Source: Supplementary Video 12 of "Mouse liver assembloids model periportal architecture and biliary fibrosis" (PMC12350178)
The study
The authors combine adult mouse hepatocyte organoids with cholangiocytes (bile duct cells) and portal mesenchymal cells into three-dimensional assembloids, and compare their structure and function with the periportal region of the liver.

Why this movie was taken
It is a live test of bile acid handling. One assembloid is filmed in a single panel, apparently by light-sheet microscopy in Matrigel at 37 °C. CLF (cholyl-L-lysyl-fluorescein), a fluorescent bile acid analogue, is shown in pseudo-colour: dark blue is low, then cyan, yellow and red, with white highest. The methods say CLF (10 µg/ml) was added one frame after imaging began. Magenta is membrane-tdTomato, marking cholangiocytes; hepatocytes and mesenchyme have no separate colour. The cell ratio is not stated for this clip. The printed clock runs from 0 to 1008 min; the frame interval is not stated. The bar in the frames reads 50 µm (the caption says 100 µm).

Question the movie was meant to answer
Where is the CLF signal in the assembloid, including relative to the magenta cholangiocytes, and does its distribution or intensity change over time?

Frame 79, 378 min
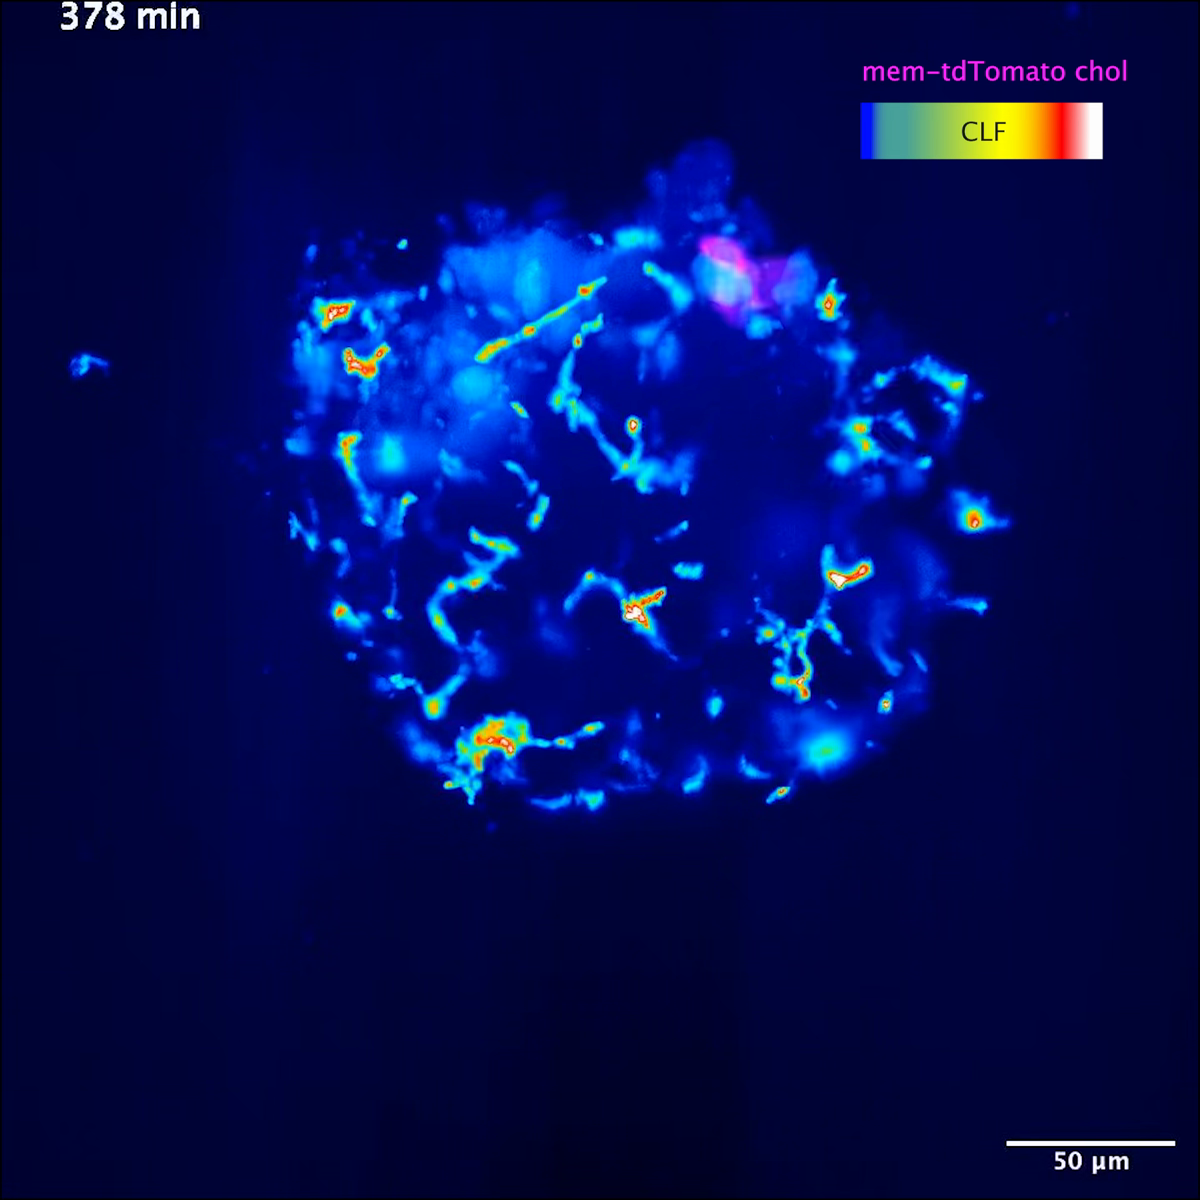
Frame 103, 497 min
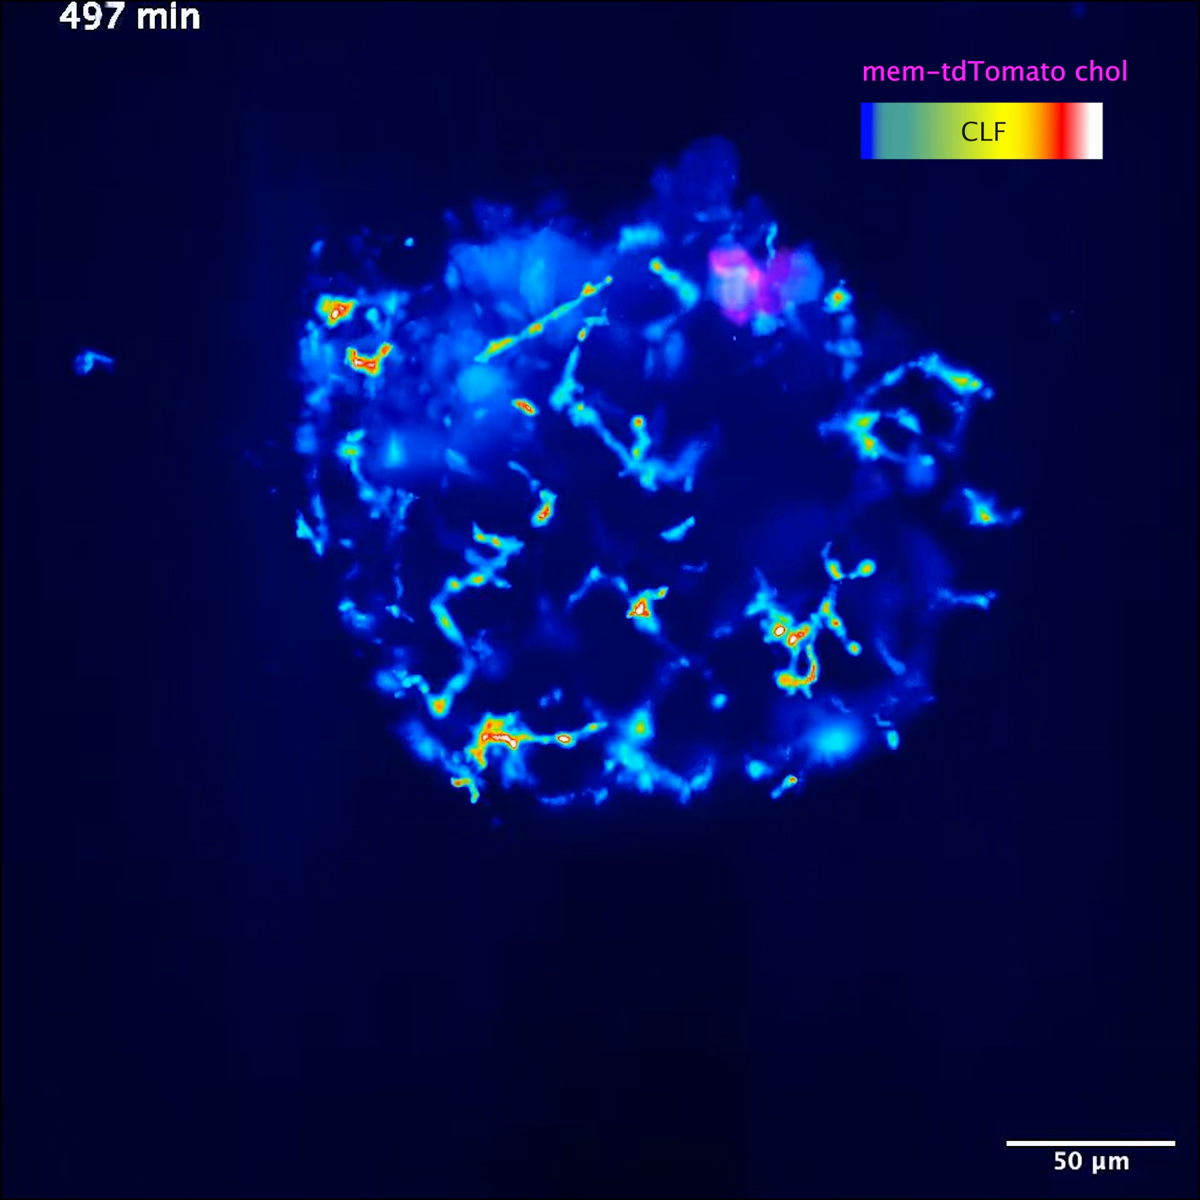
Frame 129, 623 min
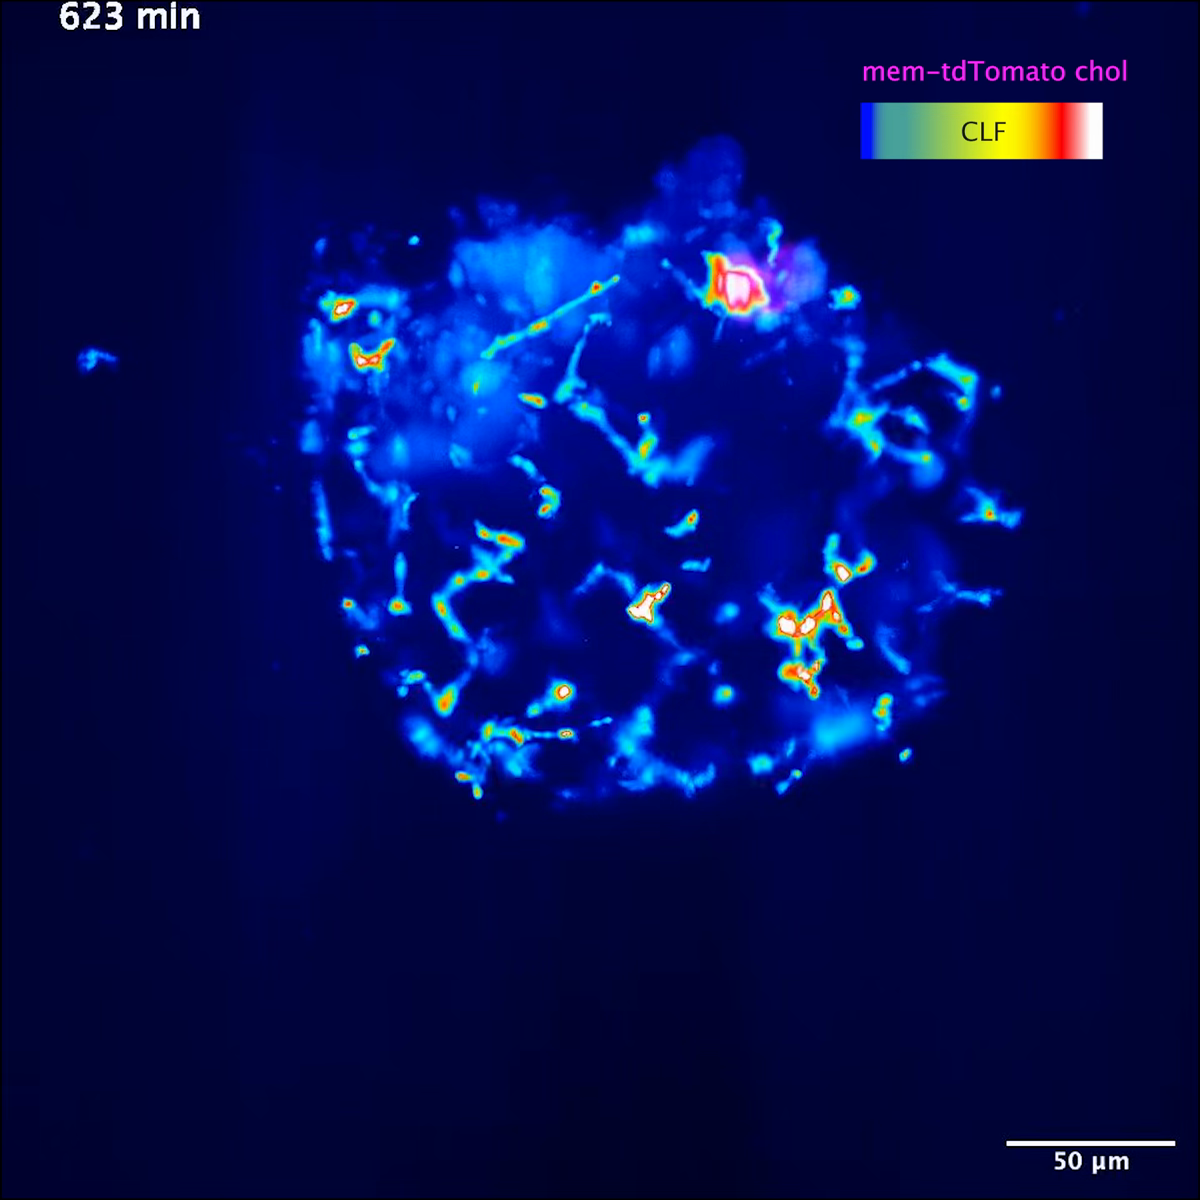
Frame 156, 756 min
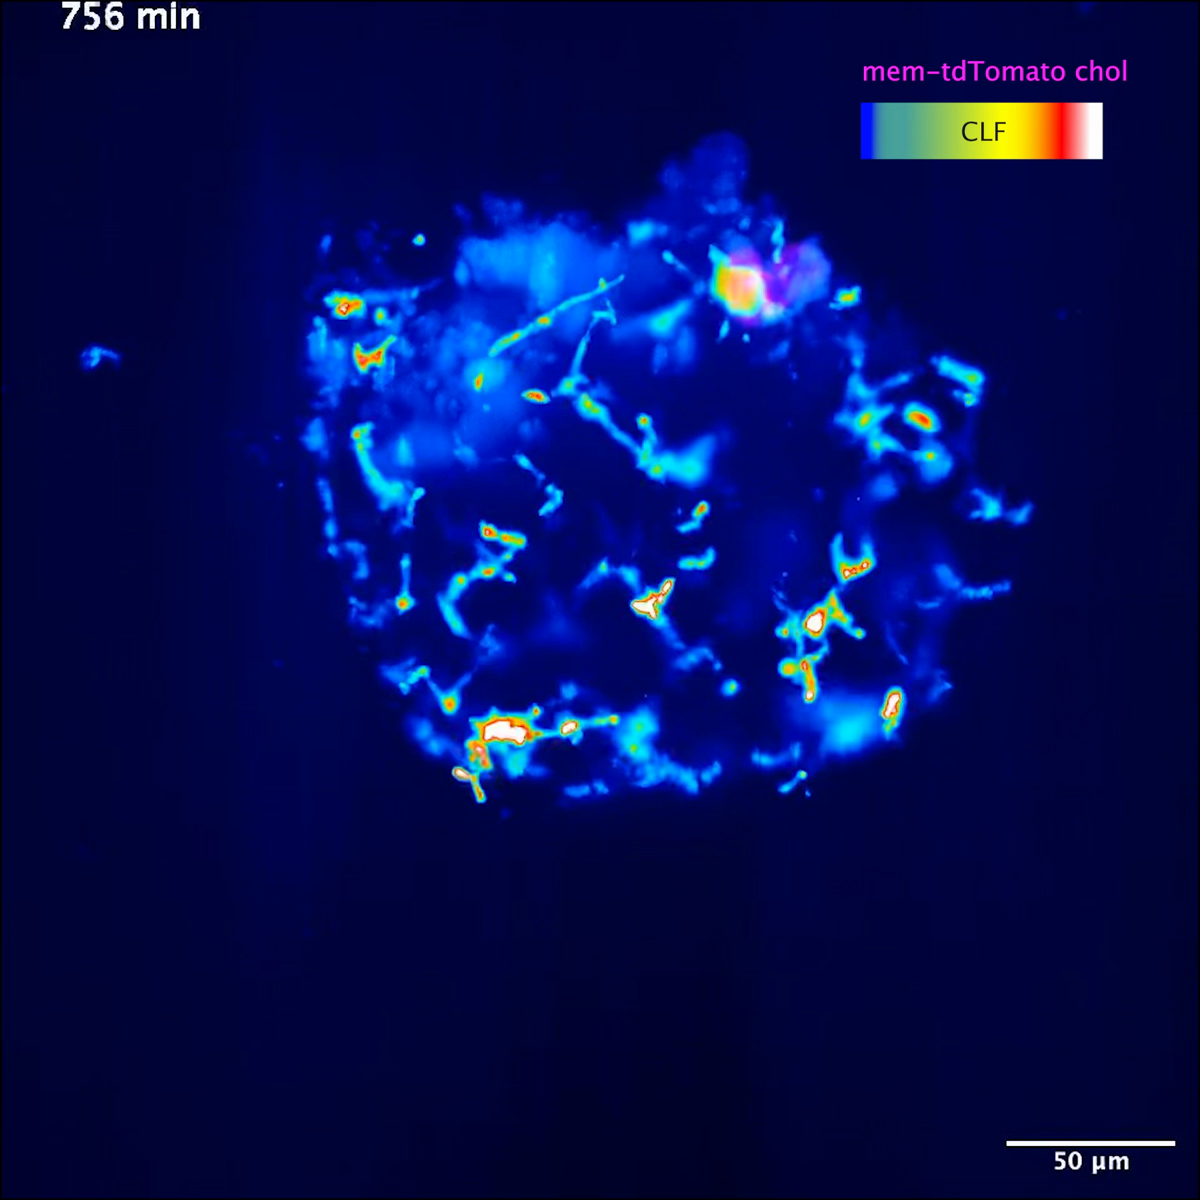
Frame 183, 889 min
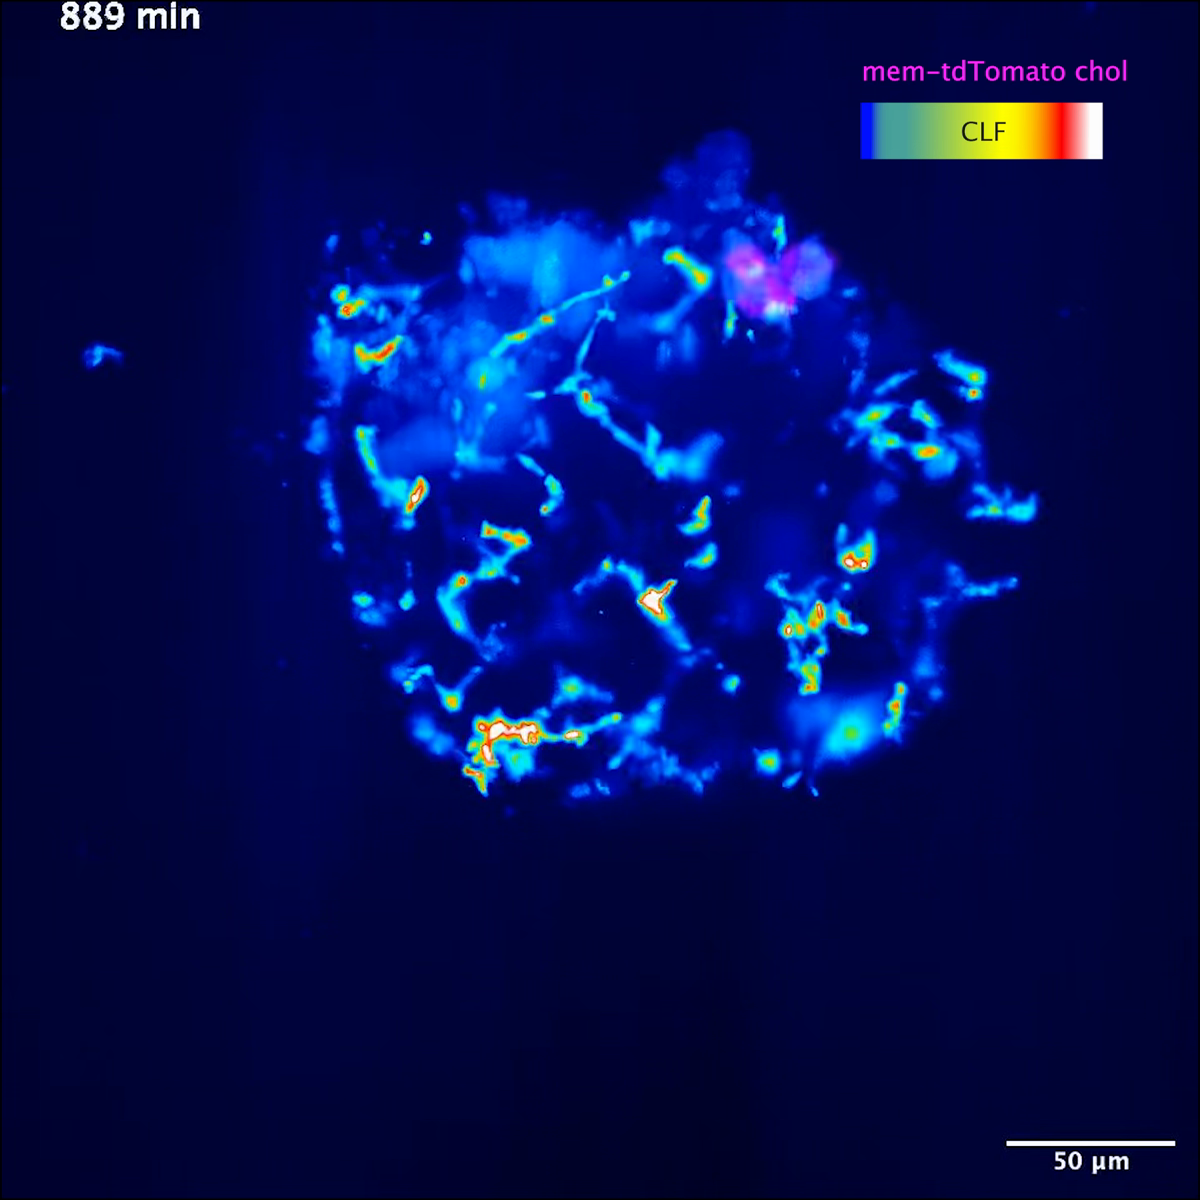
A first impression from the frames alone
A saturated oval about 7 by 12 µm appears within one step and is gone within about 14 min, as neighbouring limbs lose CLF. Seen: at 630 min a bright, smooth oval sits against the branched network where there was none at 623; the upper limbs dim in the same step and the oval is gone by 644. Established: in obstructed mouse liver, apical membrane rupture and bleb-like structures that move bile have been described. Inference: this could be a canalicular bleb into a hepatocyte, a transient side lumen, or a hepatocyte flooded with bile that clears it or lyses. It may be a rupture-and-repair event caught live in a structure without adequate outflow.

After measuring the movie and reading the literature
A bile canal twice forms a short-lived bulge
In one lab-grown piece of mouse liver, a bright bag of bile tracer appeared twice beside the same branch of the bile canal network as that branch dimmed, and each bag was gone within about 14 minutes with no lasting leak visible.

What could not be tested comes first: this clip has no z-stack and no membrane, actin or death marker, so position inside a cell, pressure, and rupture with repair are untested.

In this assembloid the bile tracer CLF outlines branching canaliculi. At 630 min a bright, smooth oval appears in the dark space beside one branched part; at 637 it is smaller and rounder, and at 644 it is gone. The file repeats some frames, so this is two real time points 7 min apart. The saturated core is 6.1 by 10.7 µm by the printed bar. In the same step the neighbouring upper and right limbs lose 30% and 34% of their display signal. The first reader's observation is correct.

A second bag was missed. It is faint at 735 min, saturated at 742 and absent at 749, 1.5-5 µm from the first. Of 144 steps, the two bag onsets are the two largest joint falls of these limbs, and the only two in which both lose over a quarter. I drew those regions after seeing the event, so this describes rather than proves a link.

Evidence also runs the other way. Five of seven large falls of the right limb had no bag. The first bag is clearly continuous with the right-limb tip, but the second has only weak links, slightly better to the lower arm. Neighbouring tissue also changed at 630 and one block shifted slightly at 637, so a local change of plane is not excluded. The first bag followed the network's fullest state; the second came while it was emptying.

The best reading, about 65%, is a reversible side-bleb or pocket of the canalicular lumen: two events in one assembloid. A flooded or lysing hepatocyte fits poorly, since the outline is bounded, nearby dark space returns to baseline and the network refills. Whether contents return to the canal or leave as a vesicle is undecided. None of three other CLF movies shows a clear counterpart, but one has no network and the others are coarser, at 10-15 min.

The paper shows an early 42 min window around the duct and marks inward blebs only in fixed Mdr2-knockout material. Swelling, vesicle budding and collapse of cultured mouse canaliculi are known, as are pressure-driven blebs. What is left as new is the tracer-filled, recurrent case in an assembloid. The raw z-stack at 623-644 and 728-749 min would be decisive.

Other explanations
1. Out-of-plane lumen or local tissue movement bringing an existing side pocket into view (18%). For: slice or projection not stated in the caption; low frame-to-frame correlation at 630 in the network and two neighbouring blocks (ranks 6, 11, 15 of 144) and a 0.92 px local shift at 637. Against: global shift about 0.2 px or less, assembloid signal area not reduced, two short visits near one place each with joint limb dimming.
2. Bleb that pinches off as a vesicle and leaves the cell or plane (14%). For: rounder and about 2.4 µm away at 637, links to the network weaken from 180 to 80-105, display total falls by 644. Against: no vesicle is followed away.
3. Hepatocyte flooded by rupture, or lysis (2%). Against: bounded outline, no persistent signal nearby, upper limbs back to 145 by 679 min, second bag near the same place. The nearby dark-space reading does rise at 630 and 637 (22.9, 47.1), which I attribute to the oval overlapping that box.
4. Particle, compression or splicing artefact (1%). For: off-scale pinkish rim colours at 637. Against: two unique time points, continuity with the limb at 630, recurrence.

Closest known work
PMC10481669 (opened at passages), nearest. Same: cultured mouse hepatocyte canaliculi imaged live undergo 'repeated cycles of swelling, vesicle budding and collapsing', and remodel even untreated. Differs: cycles described as pronounced under DCA, 2D primary hepatocytes, brightfield, 15 min steps, no tracer. Left as new: tracer-filled bags at one site in an assembloid, with the neighbouring canal dimming in the same step (2 events, 1 assembloid).
PMC9930133 (opened at passages). Same: luminal pressure makes the apical membrane bleb into the cytoplasm. Differs: pressure by microinjection. It cites Gupta 2017 (J Hepatol; not opened) for inward blebs; PMC10481669 cites it for bile-regurgitative vesicles.
PMC4867683 (opened at passages). Same: spontaneous opening and closing every 20-30 min that moves bile to a neighbouring lumen. Differs: HepaRG and human hepatocytes, no side bleb.
PMC6694703 (abstract only): apical rupture and bile infarcts in obstructed liver. PMC8185093 (abstract only) and PMC13334853 (passages): CLF in hepatobiliary organoids; the words searched found no blebs in PMC13334853.

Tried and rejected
The printed colour bar did not invert the movie colours well (no bright-cyan range), so I used an approximate ordinal index, saturated at white. A search for blobs present for 3 or fewer time points and dark before and after found 6 distinct events in the main movie: 504, 616, 630-637, 693, 742, 966 min. By eye 616 is a widened limb, 693 a filled corner of the right limb, 504 and 966 enlargements of existing ends. Without drift correction Video 13 gave hundreds of false hits; a first attempt returned nothing. A saturated ball at the lower right edge grew from about 545 min and vanished between 616 and 630 min; slower and distant, not counted. On recheck I dropped two statements: that both bags hang from the right limb (the second does not clearly), and that they share one point to 1.4 µm (range 1.5-5.3 µm).

